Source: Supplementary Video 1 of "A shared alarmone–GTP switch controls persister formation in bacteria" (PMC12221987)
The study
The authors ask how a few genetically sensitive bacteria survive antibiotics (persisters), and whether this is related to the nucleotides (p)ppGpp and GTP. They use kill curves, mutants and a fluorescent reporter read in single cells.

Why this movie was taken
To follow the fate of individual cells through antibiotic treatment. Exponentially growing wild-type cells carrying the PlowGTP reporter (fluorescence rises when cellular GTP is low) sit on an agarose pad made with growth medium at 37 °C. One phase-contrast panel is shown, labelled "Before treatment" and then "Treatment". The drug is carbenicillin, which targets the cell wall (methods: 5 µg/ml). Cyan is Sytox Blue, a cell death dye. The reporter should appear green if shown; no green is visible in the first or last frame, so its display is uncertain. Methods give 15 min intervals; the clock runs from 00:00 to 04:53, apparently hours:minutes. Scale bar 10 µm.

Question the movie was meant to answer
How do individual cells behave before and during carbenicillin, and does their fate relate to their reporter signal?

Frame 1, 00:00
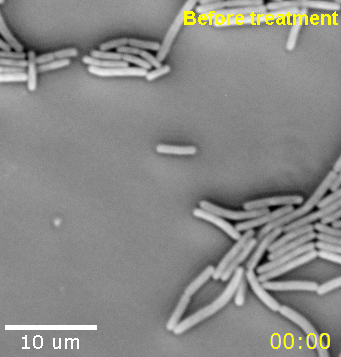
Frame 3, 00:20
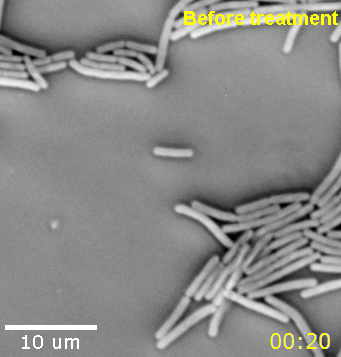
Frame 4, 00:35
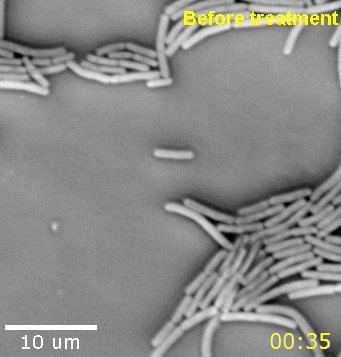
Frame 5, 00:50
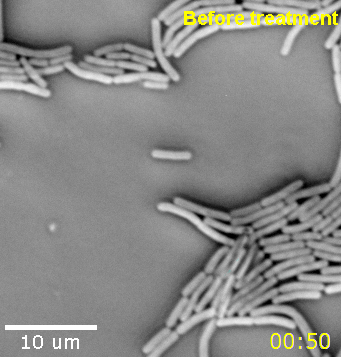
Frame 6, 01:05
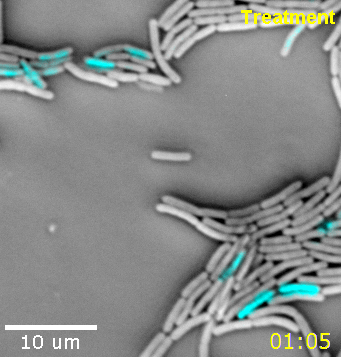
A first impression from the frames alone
A rod already arrested before the drug outlasts every other fully visible cell. Frames: the rod stays about 4.1-4.2 µm long and never divides or takes up Sytox Blue. Over the 50 pre-drug minutes, many cells in the same field lengthen and divide. It remains dense to 04:53, when nearly all others are ghosts. Established: beta-lactam killing depends on active wall synthesis. Inference: this is a candidate for a spontaneous, pre-existing arrest within a growing population rather than a drug-induced one. Low GTP is one possible cause, but no reporter signal is displayed. It is one cell, and it may be dead yet sealed, or damaged.

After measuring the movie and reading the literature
Low-GTP stalled cell survives; another stalled cell dies
A bacterium that had stopped growing before the antibiotic stays intact while its neighbours die, as the paper itself reports for this same low-GTP cell, but a second cell that had also stopped growing is among the first to fade.

The decisive test, regrowth of this rod after drug removal, is not in the movie, and one measurement goes against the simplest reading: a second arrested cell in the same field dies.

The lone rod itself is as described. It stays 4.10-4.14 µm for the 50 minutes before carbenicillin (0.006 ± 0.006 per hour), does not divide, and moves only with field drift. The same measure sees a growing rod in Supplementary Video 2 go from 4.12 to 5.52 µm in 30 minutes, and the upper-left cells here gain 32% in drift-corrected area. During the drug the rod shows no displayed dye and stays dense to 04:53. It is the one fully visible, dense, dye-free rod left; a pale dyed rod and some edge-cut cells also remain.

The paper already reports it. Fig. 3c arrows this rod, green at time 0 and the only visibly bright cell, and follows it to 290 minutes. The text says only bright cells were non-growing and remained viable, citing this movie. Sorted bright cells survive vancomycin better, and in other cells the reporter rises before arrest. So a spontaneous low-GTP persister is the best reading, at about 80%. What is seen is arrest and intactness; the role of GTP in this cell, and its being alive, are inferred. The field was chosen for a bright cell.

The caution is new to my reading. A short rod at the end of the upper-middle bundle holds 2.55-2.61 µm over the same 50 minutes while neighbours push it around. At the first drug frame it pales, before the growing cells touching it, with no visible dye. It is not visibly bright in Fig. 3c. In Supplementary Video 4 an isolated rod holds 2.57-2.65 µm for 45 minutes, shows no green, and also pales at the first drug frame, with faint dye. Thus 1 of 3 pre-drug arrested rods I found stayed intact, and it was the bright one. This does not fit 'only bright cells were non-growing', and it argues that arrest by itself is not enough. Three cells cannot settle it: the two short rods may have been dying, hurt by the drug addition, or DNA-less, and weak reporter signal may be hidden by display scaling.

Nearest outside paper opened: PMC12074638, where a non-growing E. coli cell survives ampicillin and regrows, though most exponential-phase persisters had been growing. The given finding is the source paper's own; what is left as new is the two arrested cells that died, a lead only.

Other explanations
1) Dead but sealed, or permanently damaged (about 15%). For: no regrowth, and dye exclusion does not prove life; GFP may outlast a cell. Against: sorted bright cells form colonies as a population. 2) Local failure of drug or dye (about 2%). For: the rod is isolated in agarose. Against: cells above, below and to the right die; there are no cells to its left, so that side is untested. 3) Arrested for a reason other than low GTP, reporter brightness secondary (about 3%). Against: Extended Data Fig. 8 traces show the reporter rising before arrest in other wild-type cells. 4) Drug-induced arrest: excluded for this cell, arrested and bright before the drug. 5) Tracking, display or repeated-frame artefact: excluded.

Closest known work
PMC12221987 (source; passages and figures opened): same cell, same claim, with its reporter image. Left over: the length trace, and the arrested non-bright rods that die. PMC12074638 (passages opened), nearest outside paper: an E. coli cell with no growth before or during ampicillin regrew after removal; differs in species, and most exponential-phase persisters there were growing beforehand. Abstract openings only, not opened: PMC6853874 (B. subtilis sasA noise and tolerance), PMC6465370 (E. coli (p)ppGpp persisters live); PMC12864937 (UPEC ampicillin survival independent of growth rate), a check. Balaban 2004 is known only through PMC12074638.

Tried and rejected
Uncorrected bundle area (+37%) replaced by drift-corrected +32%. Lower-cluster area failed as a growth control. Thresholded major axis in Supplementary Video 2 is unstable as cells dim, so I use half-maximum lengths from the clean frames. My earlier statement that cells die on all sides was wrong: none lie to the left. A pale stub under the top label was checked as a further arrested cell but its upper end is hidden, so it is not counted. Videos 2 and 3 cannot test survival; in Video 3 an upper pair is nearly static from the start (61.4 to 62.7 px in 60 min), visibly green only later, in the mutant. I did not search every crowded cell for arrest, so 3 is a minimum.

